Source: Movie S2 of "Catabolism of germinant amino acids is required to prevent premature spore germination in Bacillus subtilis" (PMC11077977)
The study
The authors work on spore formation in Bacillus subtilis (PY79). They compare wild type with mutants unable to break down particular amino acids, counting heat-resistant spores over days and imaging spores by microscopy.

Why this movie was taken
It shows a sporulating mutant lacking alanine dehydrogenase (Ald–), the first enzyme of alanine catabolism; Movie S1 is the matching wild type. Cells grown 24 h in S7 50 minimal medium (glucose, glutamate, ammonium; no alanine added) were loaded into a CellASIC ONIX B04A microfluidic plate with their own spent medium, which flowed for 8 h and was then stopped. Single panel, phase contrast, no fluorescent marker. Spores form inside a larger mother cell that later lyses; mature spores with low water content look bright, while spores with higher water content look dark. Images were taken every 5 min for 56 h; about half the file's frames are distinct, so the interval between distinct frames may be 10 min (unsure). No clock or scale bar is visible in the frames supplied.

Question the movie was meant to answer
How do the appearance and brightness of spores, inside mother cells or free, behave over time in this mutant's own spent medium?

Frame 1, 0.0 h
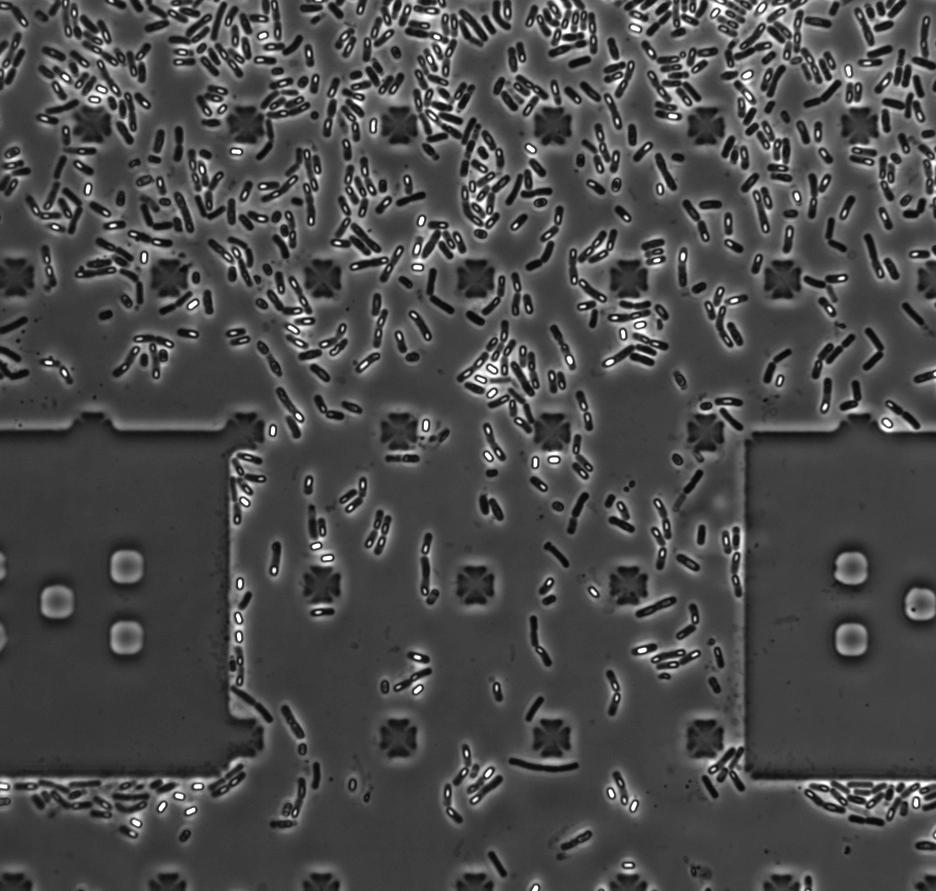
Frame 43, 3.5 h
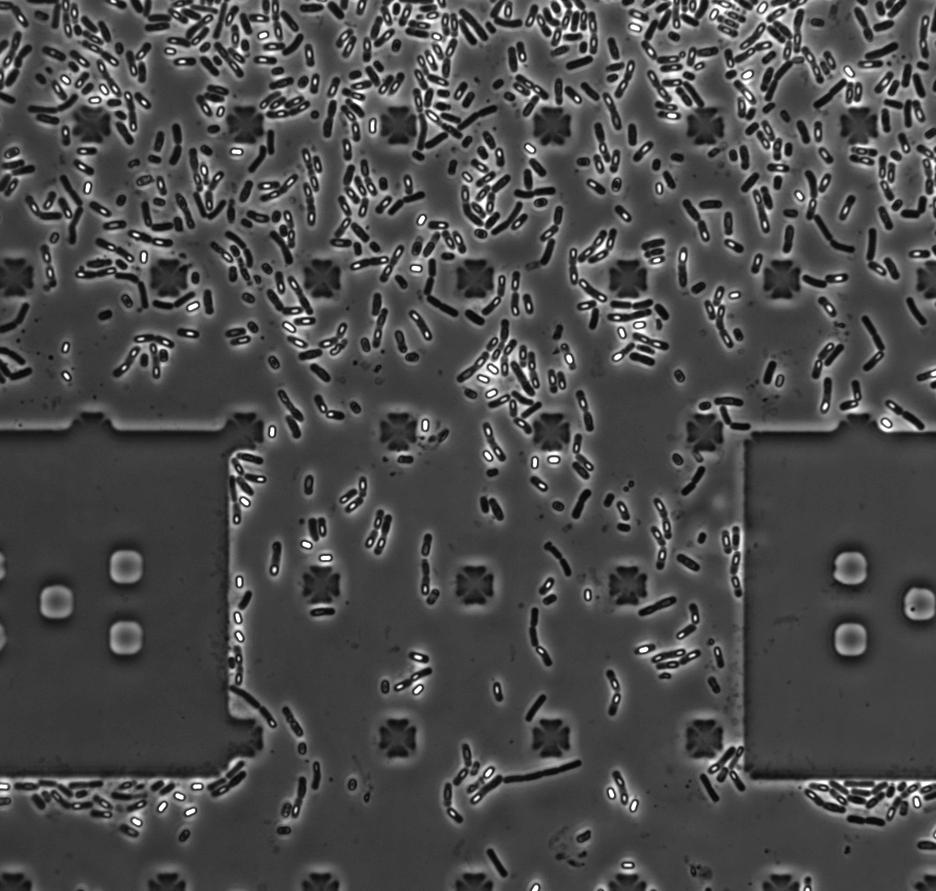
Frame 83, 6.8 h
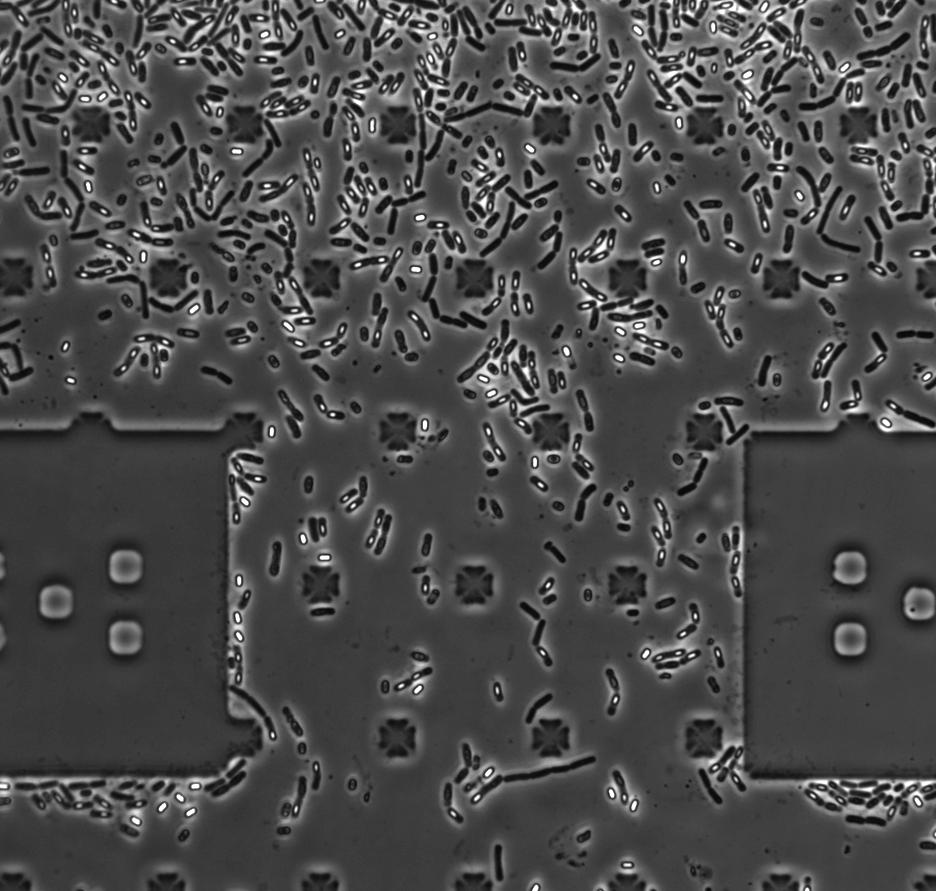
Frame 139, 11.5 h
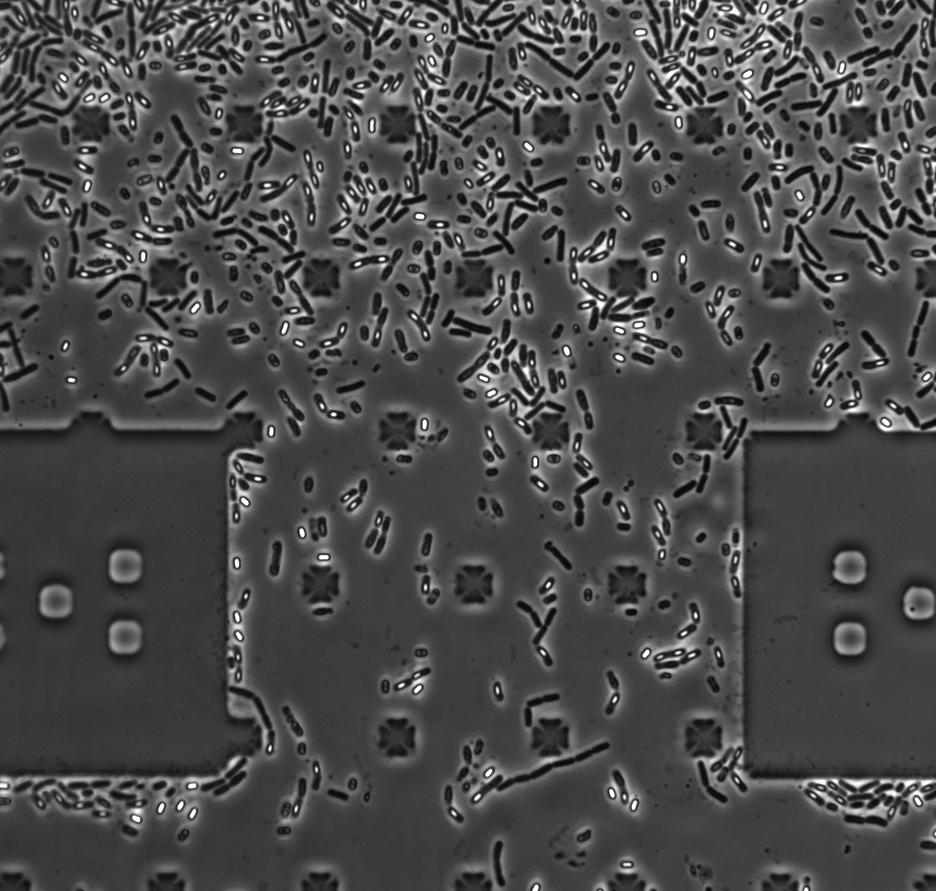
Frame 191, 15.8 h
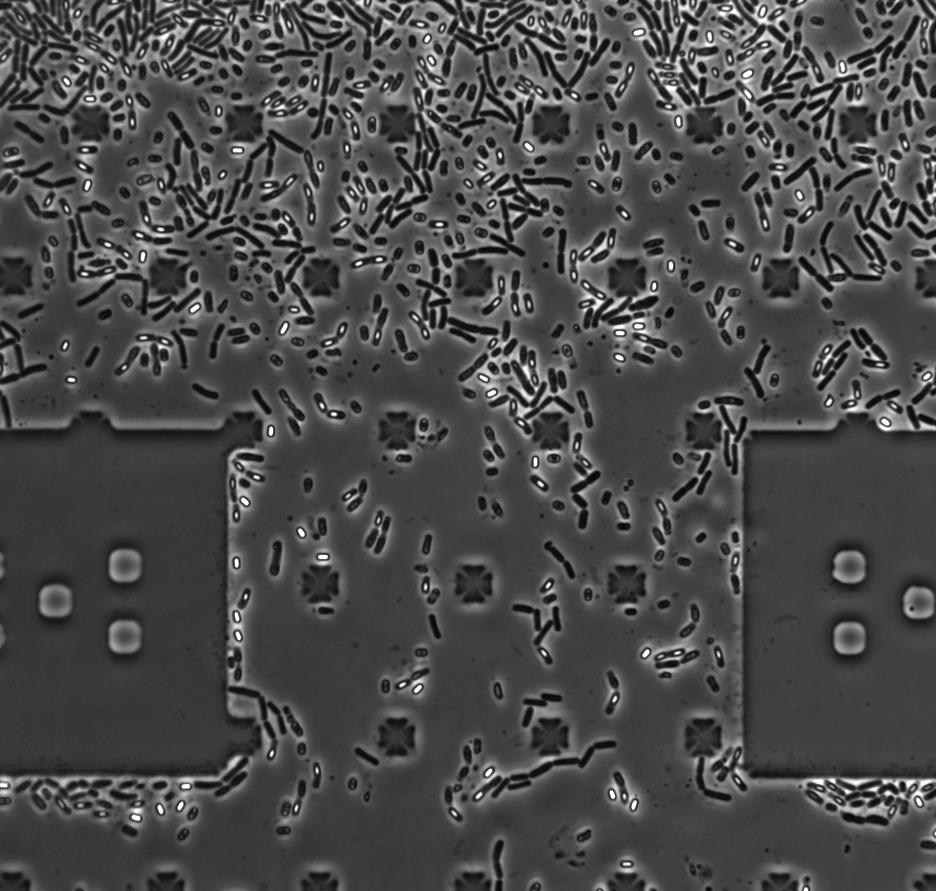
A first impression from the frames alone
Finished forespores rehydrate inside intact mother cells, one at a time. Seen: forespores already strongly refractile turn dark within about 10-20 min while the mother-cell outline stays whole. The estimate is roughly ten an hour at first, falling to fewer than one an hour after 43 h. Established: an abrupt, irreversible loss of refractility is typical of germination (Ca-DPA release, cortex hydrolysis), and L-alanine is sensed by GerA. Inference: without Ald, the mother cell's own alanine triggers its forespore before release. The companion Ger- Ald- movie, where almost no spores darken, favours this over failed maturation. Alanine itself is not measured.

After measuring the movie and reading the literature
Spores without alanine breakdown germinate inside mother cells
In one movie of bacteria that cannot break down alanine, 33 enclosed spores were seen to lose their brightness abruptly, most while the mother cell still looked whole; the source paper already reports this and explains it as premature germination through the alanine receptor GerA.

First, what could not be tested: these are phase-contrast movies, so DPA release, cortex loss, mother-membrane integrity and alanine are all unseen, and there is only one Ald- movie with GerA present.

Bacillus subtilis builds its spore inside a mother cell. Dry spores look bright; germinating spores take up water and go dark. The first reader saw bright forespores of the Ald- mutant darken while the mother stayed whole. That is real in the sparse zone: 38 clean steps, 33 judged by eye to be enclosed. They are unsynchronised and do not reverse. Of 26 measurable mother bodies, 22 showed no fading before or within an hour of the event and 20 none through four hours; three had begun to fade beforehand, which fits lysis first.

Details need correcting. The fall takes a median 30 min, with only 9 of 33 within 20 min, at 10 min sampling. 'Finished' is not shown: enclosed Ald- forespores start dimmer (median 190, against 251 in wild type and 245 in Ger- Ald-), and 14 of 33 rose by over 25 grey levels before dropping. Events decline from 16 in the first 8 h to none after 43 h; the reader's whole-field rate was not measured. Darkening is not special to enclosed spores: automatic counts gave 28 of 61 enclosed and 3 of 6 free, and 25 of 52 dim and 6 of 15 bright. Only saturated spores looked stable, 11 of 15.

The controls fit germination. After removing hits caused by motion, about 4 of 42 wild-type, 0 of 144 Ger- and 0-1 of 269 Ger- Ald- spores darkened. GerA-independent failure of maturation should have persisted without GerA.

The paper says this. It reports 77.1% of Ald- spores darkening against 5.3% in wild type, marks an enclosed example in Fig 2D, and shows that GerA loss prevents it (Fig 3C, Fig S3). It also ran several tests the reader proposed: single receptor deletions and alanine measurement. The claim that each mother cell's own alanine is the trigger is unproven, and the paper's coculture, in which Ald+ neighbours clear the medium and protect Ald- spores, speaks against a purely autonomous trigger. The Discussion also cites germination inside the mother cell in B. anthracis lacking an alanine racemase (that paper was not opened).

What is left is small: in these tracks darkening usually comes without visible lysis, where the paper stresses frequent association with it. A membrane-integrity dye with a DPA reporter would decide whether the mother is sealed. The finding is already in its source, so it scores low.

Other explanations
(a) GerA-independent failure of maturation. For: Ald- forespores start dimmer. Against: it predicts darkening in Ger- Ald-, seen in 0-1 of 269. About 4%. Immaturity raising sensitivity to GerA is not excluded. (b) Mother lysis or leakage first. For: the body faded before darkening in 3 of 26 and the paper reports frequent association with lysis. Against: no such fade in 22 of 26. Leakage without loss of the dark body is untested; this affects the trigger's route, not germination itself. (c) Motion, focus or drift: caused nearly all control hits, but darkened Ald- spores stay visible in place. About 1%. (d) Phototoxicity or device effects: the three control strains stay mostly bright. About 1%.

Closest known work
Only PMC11077977 (the source) was opened: same strain, movie, event and mechanism. What is left as new is small: event times, fall duration, and the count in which the mother body outlasts darkening (20 of 26 through 4 h). Not opened: B. anthracis lacking its sporulation alanine racemase germinates inside the mother cell (the paper's ref 56, known only through its Discussion); same kind of event, different enzyme and species. GerA-mediated premature germination of abnormal B. subtilis spores (its ref 31, through its text). Search openings only, not opened: PMC5754360, Ald in spore memory and alanine-induced outgrowth; PMC7911427, yncD racemase mutant spores germinate more; PMC4366231, GerA alone responds to L-alanine or L-valine. All three differ in dealing with finished spores.

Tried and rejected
Two peak detectors missed large free spores and picked up halos; a component detector missed saturated spores. The relaxed version's enclosed/free flag counts touching neighbours, so enclosure was judged by eye and the call-31 free/enclosed comparison is unreliable in either direction. Automatic control counts were mostly motion and were corrected by montage. The dense zone was not tracked; many sparse traces were captured by halos, so 38 of 79 is not a germination fraction. Event time against initial brightness: rho -0.31, p 0.08, not significant. Body rays <10 px were excluded. The idea that free or bright spores generally resist was dropped.

